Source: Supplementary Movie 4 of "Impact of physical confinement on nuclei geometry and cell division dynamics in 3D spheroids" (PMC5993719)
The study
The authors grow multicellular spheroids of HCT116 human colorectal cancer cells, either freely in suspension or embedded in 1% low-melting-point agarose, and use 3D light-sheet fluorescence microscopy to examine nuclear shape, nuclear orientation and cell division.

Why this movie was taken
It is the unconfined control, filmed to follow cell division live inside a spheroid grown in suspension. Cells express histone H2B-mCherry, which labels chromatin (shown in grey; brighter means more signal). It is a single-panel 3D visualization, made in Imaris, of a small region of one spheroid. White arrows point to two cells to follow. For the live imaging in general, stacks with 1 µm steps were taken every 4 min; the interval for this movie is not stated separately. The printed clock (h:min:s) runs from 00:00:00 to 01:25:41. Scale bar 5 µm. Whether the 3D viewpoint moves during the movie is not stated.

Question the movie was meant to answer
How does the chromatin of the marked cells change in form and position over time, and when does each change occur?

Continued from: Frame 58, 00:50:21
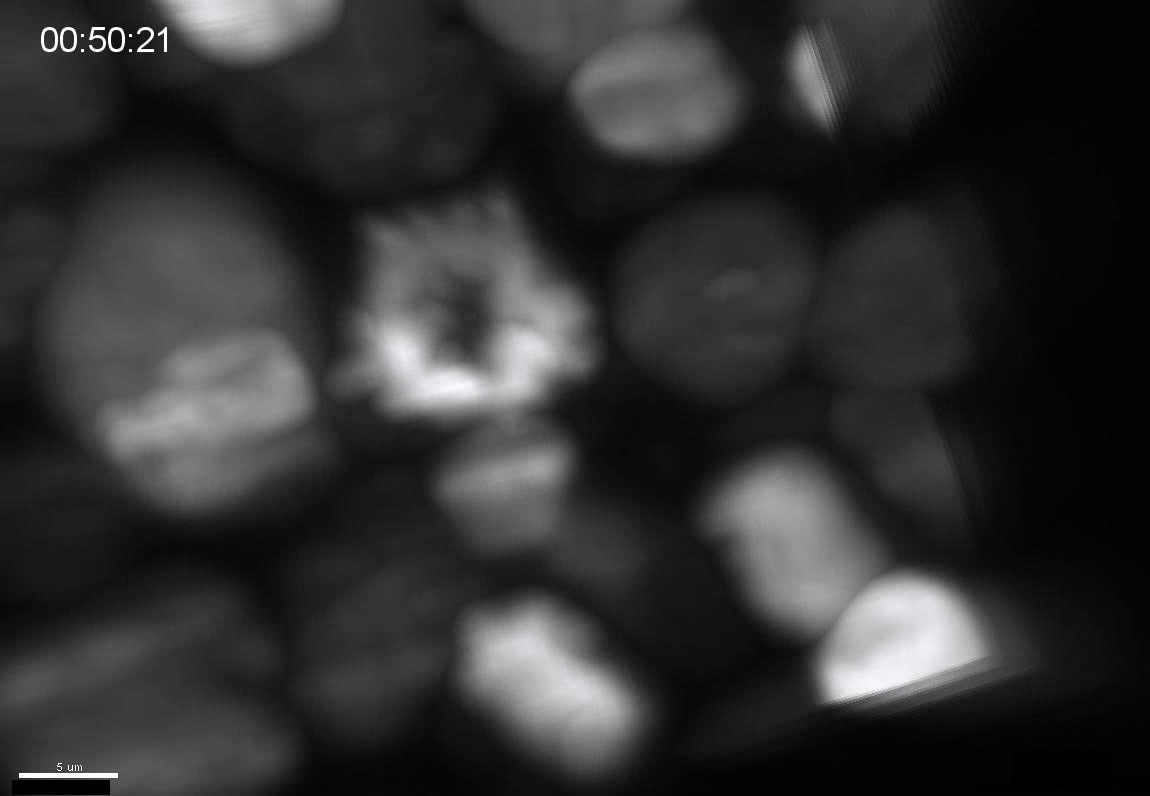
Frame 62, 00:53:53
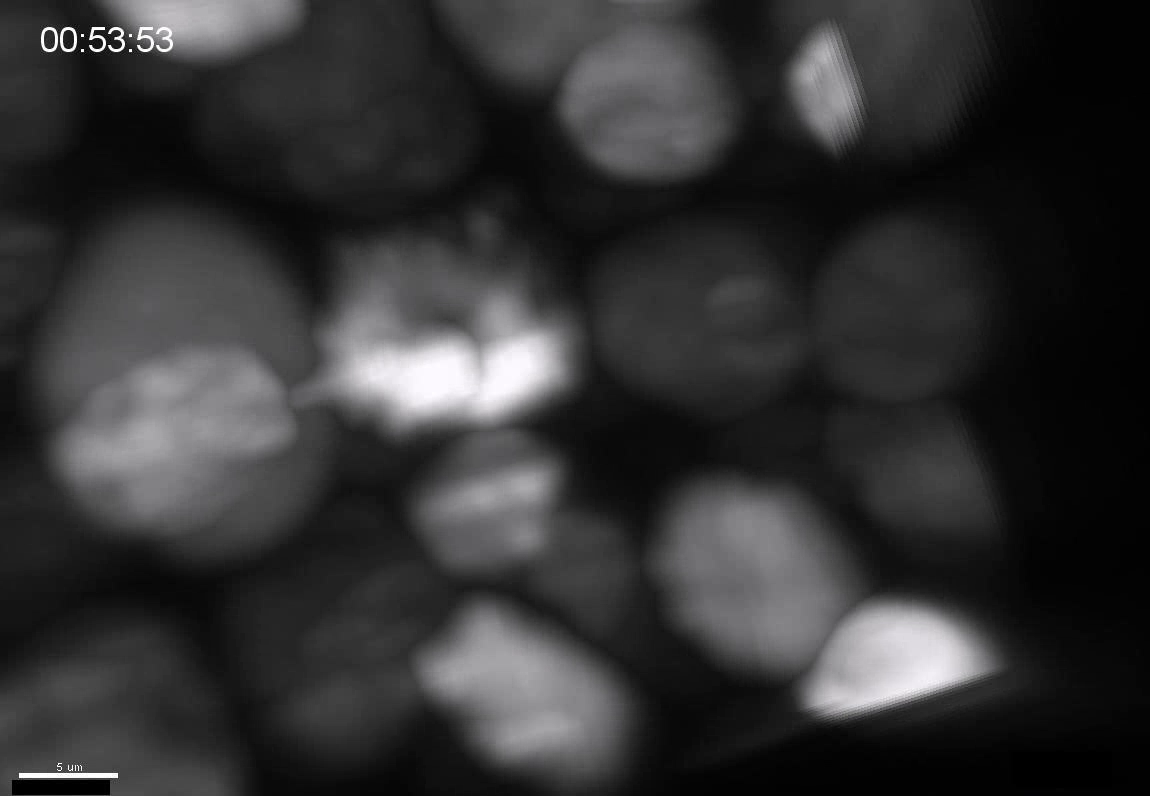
The lower cell's daughters are now in telophase, rebuilding nuclei from their chromatin at different apparent rates. The daughter farther from the upper marked cell has changed from a bar about 10 µm long and 6 µm wide to a dimmer, smoother, nearly round body about 10 µm across, which fits decondensation and probably envelope reassembly. Part of the rounding could be a flat sister set turning face-on. Its sister has also dimmed but stays elongated and lumpy, so the difference may reflect orientation more than timing. Their centres remain about 13-14 µm apart, with no visible bridge.

The upper marked cell is still in prometaphase or approaching metaphase. Its chromatin now concentrates in a bright bar about 11 µm long, with the clearing mostly filled and a dimmer fringe on one side. Chromosomes are probably gathering into a plate, the ring is tilting edge-on, or both. An arm reaches toward the large neighbouring nucleus, so alignment looks incomplete; the narrow cleft across the bar is not convincing sister separation.

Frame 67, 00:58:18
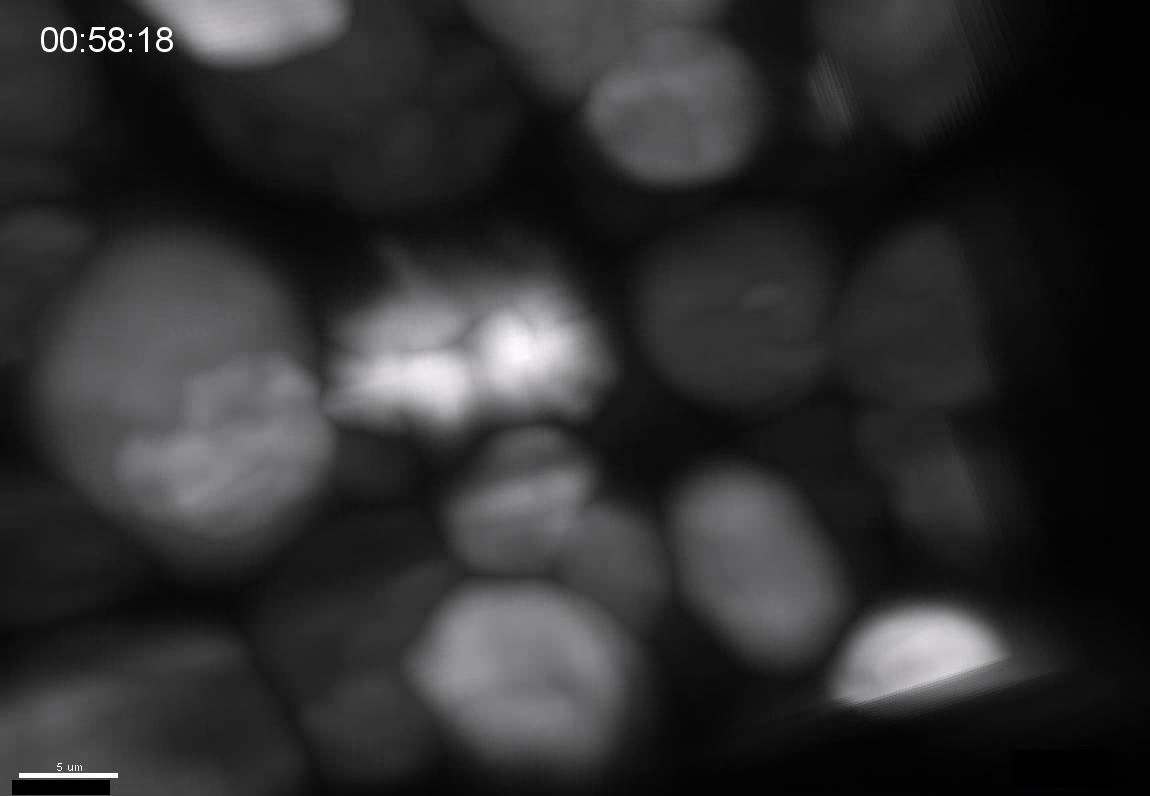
The lower cell's daughters are both rebuilding smooth nuclei, and the lagging one has caught up. The elongated, lumpy daughter is now an evenly edged, rounded body about 11 by 9-10 µm, and its sister is a smooth oval about 8 by 10-11 µm. Both are much dimmer than in anaphase, which fits decondensation inside re-forming envelopes, where import of nuclear proteins probably helps them swell. This supports the earlier suspicion that their difference came largely from orientation. Their centres stay about 13 µm apart.

The upper marked cell remains in mitosis roughly 30 min after likely envelope breakdown. Its bar has become two ragged, touching clumps, together about 14 µm long with centres about 6 µm apart; the clearing has closed and the arm toward the large neighbouring nucleus has drawn in. Early anaphase is possible, but arms still radiate from both clumps and no clean gap separates them, so a rotating or still-aligning chromosome mass seems likelier.

These changes appear together after 57:25, so their speed is unresolved.

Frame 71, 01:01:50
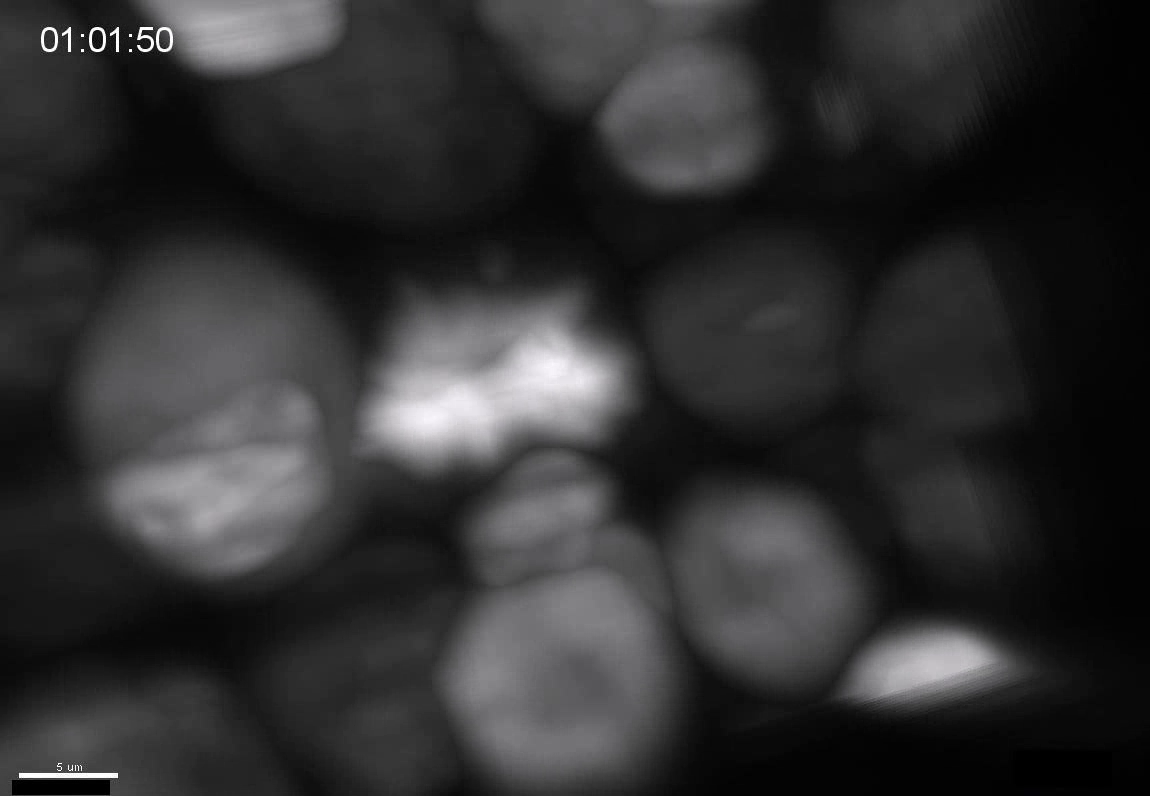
The upper marked cell is still in mitosis and has not separated its sister chromatids. Its two clumps have rejoined into one continuous band about 14 µm long, with arms along its edges and a dimmer fringe on the side away from the lower daughters. This argues against early anaphase at 58:18, since separated sisters would be expected to move apart. More likely, an unfinished or tilted plate is being turned and aligned by the spindle. At 32-35 min after likely envelope breakdown, it is near the time when the lower cell entered anaphase, so no clear delay is evident yet.

The lower cell's daughters continue their return to interphase. Both nuclei are dimmer and broader, about 12 and 10-11 µm across, fitting further decondensation and swelling. Each now has a darker centre, perhaps a re-forming nucleolus or the hollow left by ring-shaped anaphase chromatin. Their centres are slightly closer, about 11-12 µm apart, through relaxation or rotation in depth.

These changes appear after 1:00:04, so their speed is unresolved.

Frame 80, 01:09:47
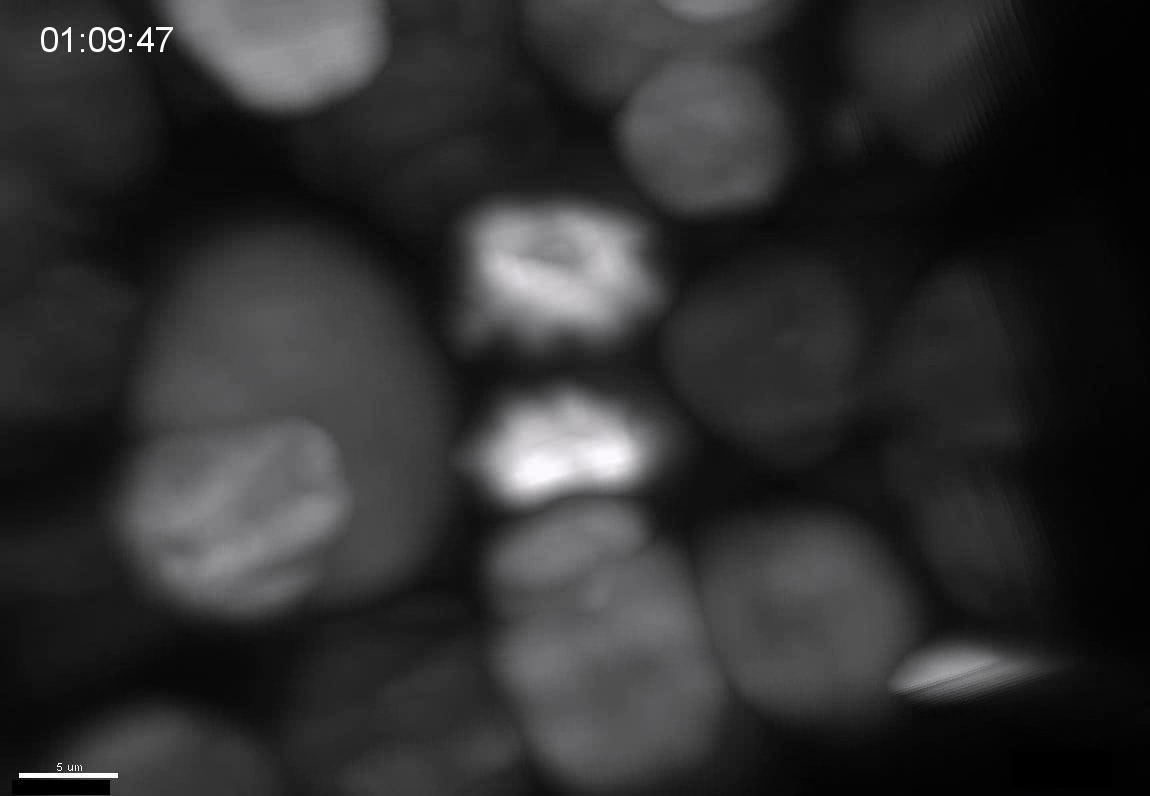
The upper marked cell is now clearly in anaphase. By 1:07:08 its band had become a dimmer, squarish ring about 12 µm across, with its upper and lower sides about 5 µm apart. That could be the plate tilting toward face-on, or sisters just starting to part; the lower cell gave a similar view, with two masses 5-6 µm apart, one acquisition step before its clear split. At 1:09:47 two chromatin sets lie parallel, each about 10 µm long, with centres about 9 µm apart and no visible bridge, as expected if cohesin has been cut and the spindle is separating the sisters. Ragged edges probably mark trailing arms, and the farther set still shows a small hollow, consistent with a ring-shaped set seen obliquely. The split appears after 1:08:54, so its true speed is unresolved.

Two clearly separate sets come about 40-43 min after likely envelope breakdown, and the lower cell, judged by the same sign, took about 40-42 min. The two cells therefore show no resolvable difference in timing at this sampling.

The lower cell's daughters remain smooth, slightly dimmer nuclei about 10 µm apart, consistent with continued decondensation.

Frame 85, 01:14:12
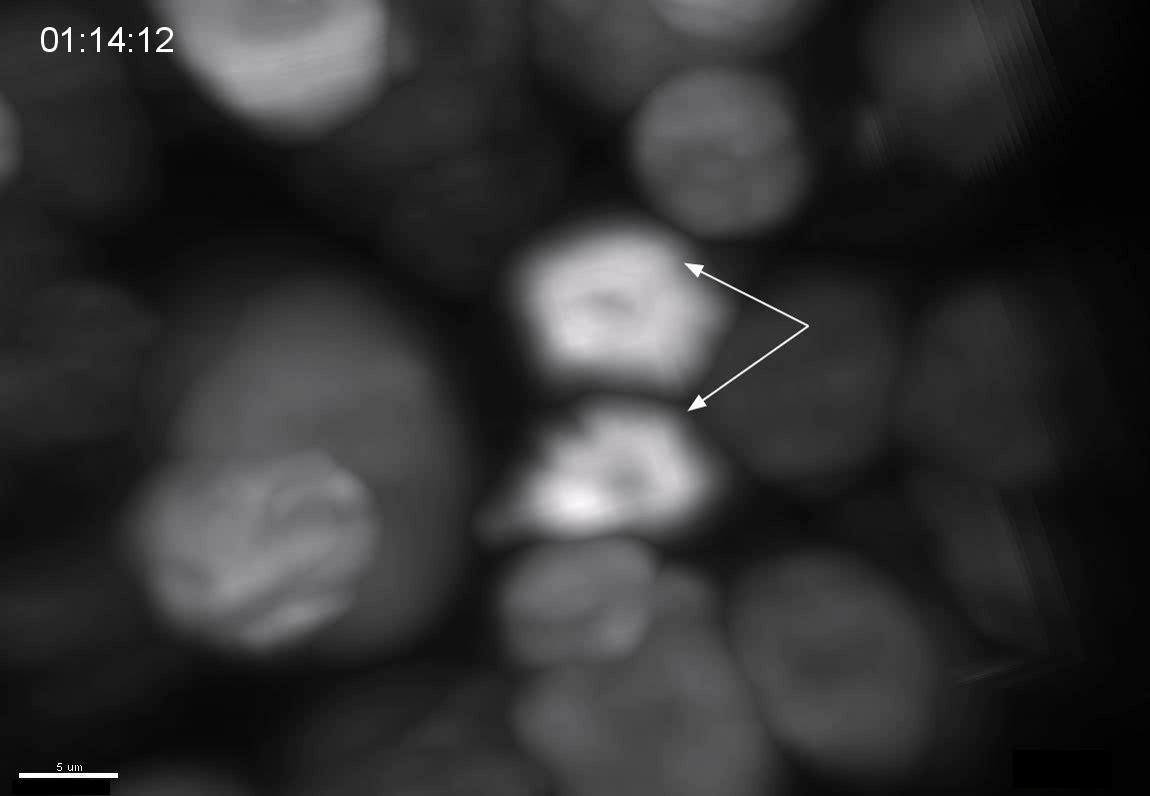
The upper marked cell is in late anaphase, its sister chromatids forming two compact sets that are beginning to lose their ragged arms. The set farther from the earlier daughters has gone from a ragged-edged block to a smoother five-sided disc, about 10 by 8 µm, with only a small central pit. Its sister is now a lopsided ring with a trailing spur, probably an arm not yet drawn in. Seeing both hollows suggests the sets have turned more face-on, as anaphase chromatin is often a ring around the spindle axis.

Their centres remain 8-9 µm apart, whereas the lower cell's sets were already 12-13 µm apart when first clearly separate. Tilting of the spindle axis into depth would hide further separation; slower spindle elongation, perhaps against crowded neighbours, is less certain. No bridge is visible. The change appears after 1:13:19, so its speed is unresolved.

The lower cell's daughters remain smooth, dim and about 10 µm apart, consistent with early interphase.

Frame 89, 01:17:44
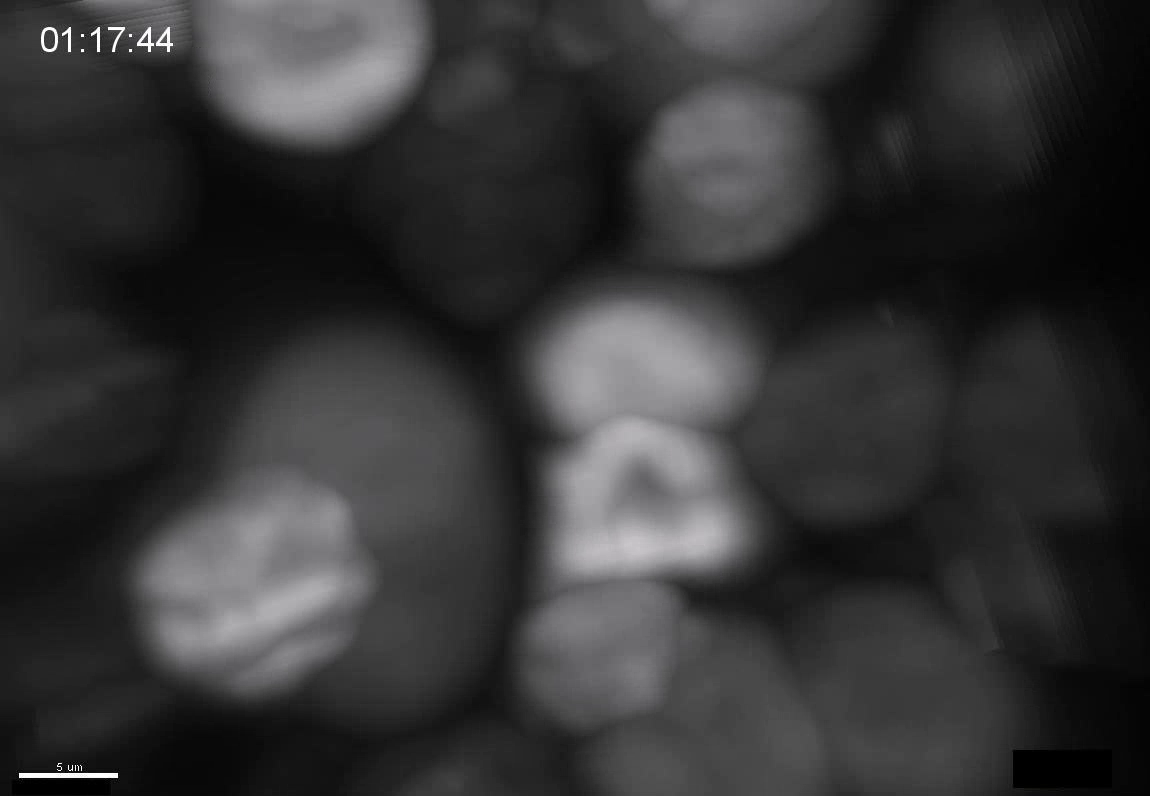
The upper marked cell is passing from anaphase into telophase, and its two sister chromatin sets look unequal. The set farther from the earlier daughters has become a dimmer, smooth oval about 12 by 7-8 µm with its pit nearly gone, which fits decondensation and probably envelope re-formation. Its sister has drawn in its spur and dimmed, but still forms a sharp-edged ring about 11 by 8 µm around a triangular clearing. Orientation may again explain much of this contrast, as it probably did for the lower cell's daughters.

Their centres now appear only about 7 µm apart and the sets meet in view. Sister sets rarely re-approach this much so soon after anaphase, so a spindle axis tilting into depth is likelier than re-approach, and weakens my suggestion of slow elongation. No bridge is evident, though the contact could hide one.

Telophase signs come about 8 min after two clearly separate sets appeared, the same interval as in the lower cell, so mitotic exit shows no difference in pace at this sampling. The change appears after 1:16:51.

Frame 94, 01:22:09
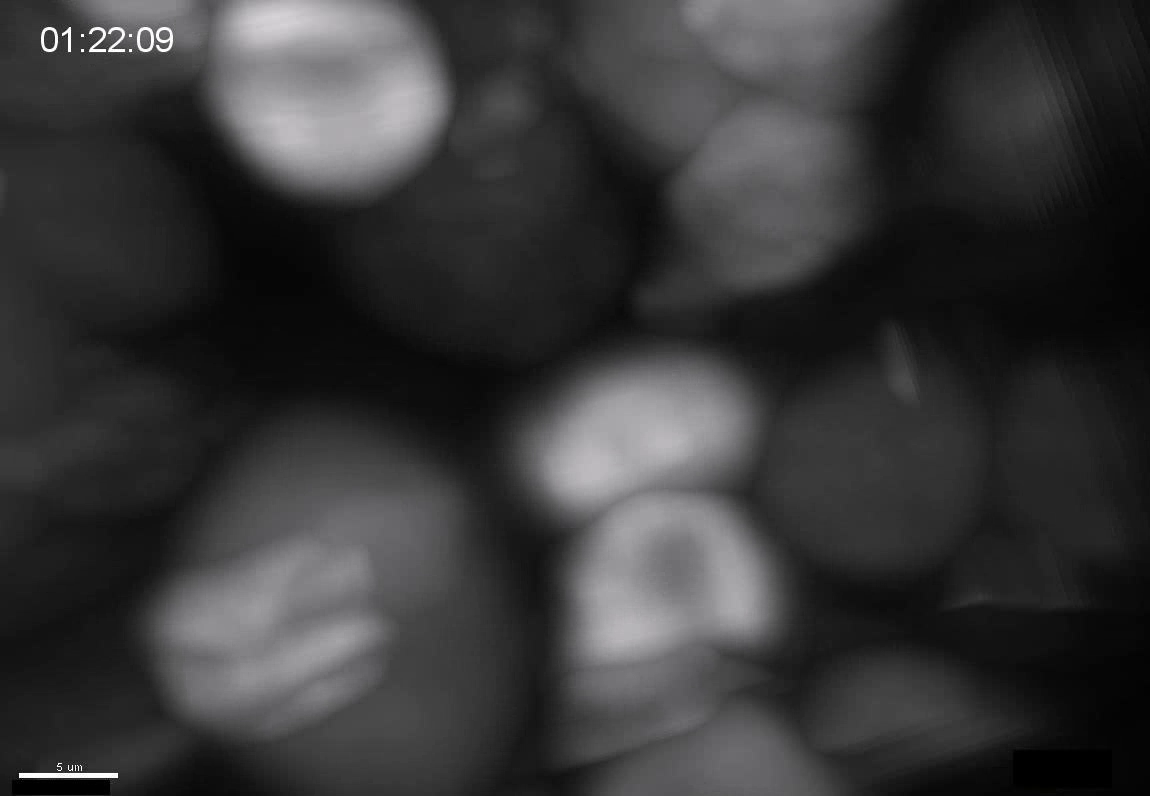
The upper marked cell is progressing through telophase, with the slower-looking daughter now rounding as well. The angular ring nearer the earlier daughters has become a smoother, dome-shaped mass about 11 by 9 µm, its triangular clearing replaced by a rounder, greyer hollow 3-4 µm across. That fits chromatin loosening into the space left by the spindle as an envelope re-forms around it, although a turn toward face-on could contribute. Its sister remains a smooth oval about 12 by 7-8 µm, now tilted and unevenly bright. It has not dimmed further, but an unmarked bright nucleus has brightened too, so intensity is a poor guide to decondensation here.

The daughters' centres are 7-8 µm apart, little changed, and no bridge is evident where they meet. Mutual tilting suggests the pair is still reorienting, probably as the cells reshape after division.

The field has shifted and nuclei around the earlier daughters look cut or distorted, so their state cannot be judged. The change appears after 1:20:23.

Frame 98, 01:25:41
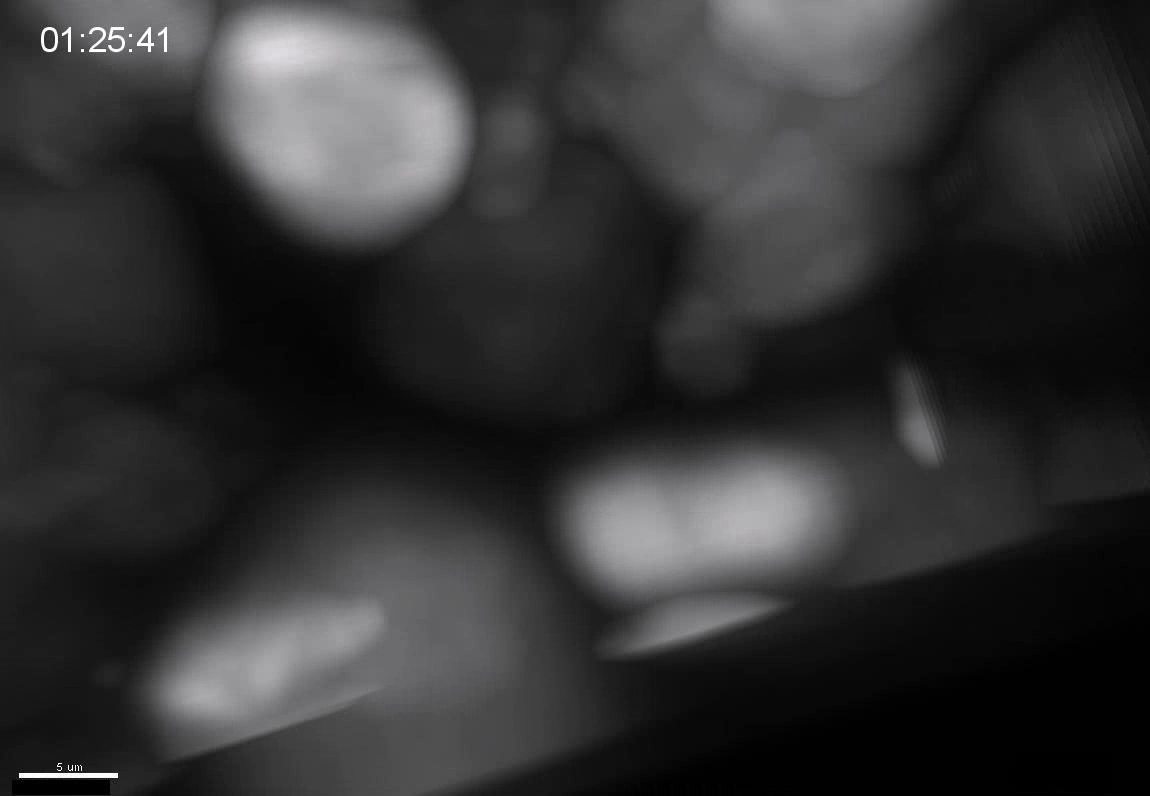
The upper marked cell ends the movie in telophase, its daughters not yet back to interphase-like nuclei. The daughter farther from the earlier pair remains bright and smooth-edged but now appears as a two-lobed bar, about 15 by 7-8 µm, with a faint central cleft. A ring-derived telophase nucleus turning edge-on would look like this, as would a lobed, re-forming nucleus; a new division is implausible so soon. Its sister survives only as a thin sliver because the edge of the imaged volume now cuts through it, so its shape, the daughters' spacing and any late bridge cannot be judged. The earlier daughters have left view. The spheroid has probably drifted or rotated, and all this appears after 1:24:48.

Overall, both marked cells went from envelope breakdown through a single anaphase to telophase. Two clearly separate sets appear by 42:24 in the lower cell and 1:09:47 in the upper, each about 40 min after likely envelope breakdown, with a hint of splitting one acquisition step earlier in both. Two unconfined cells cannot show how confinement alters that timing.

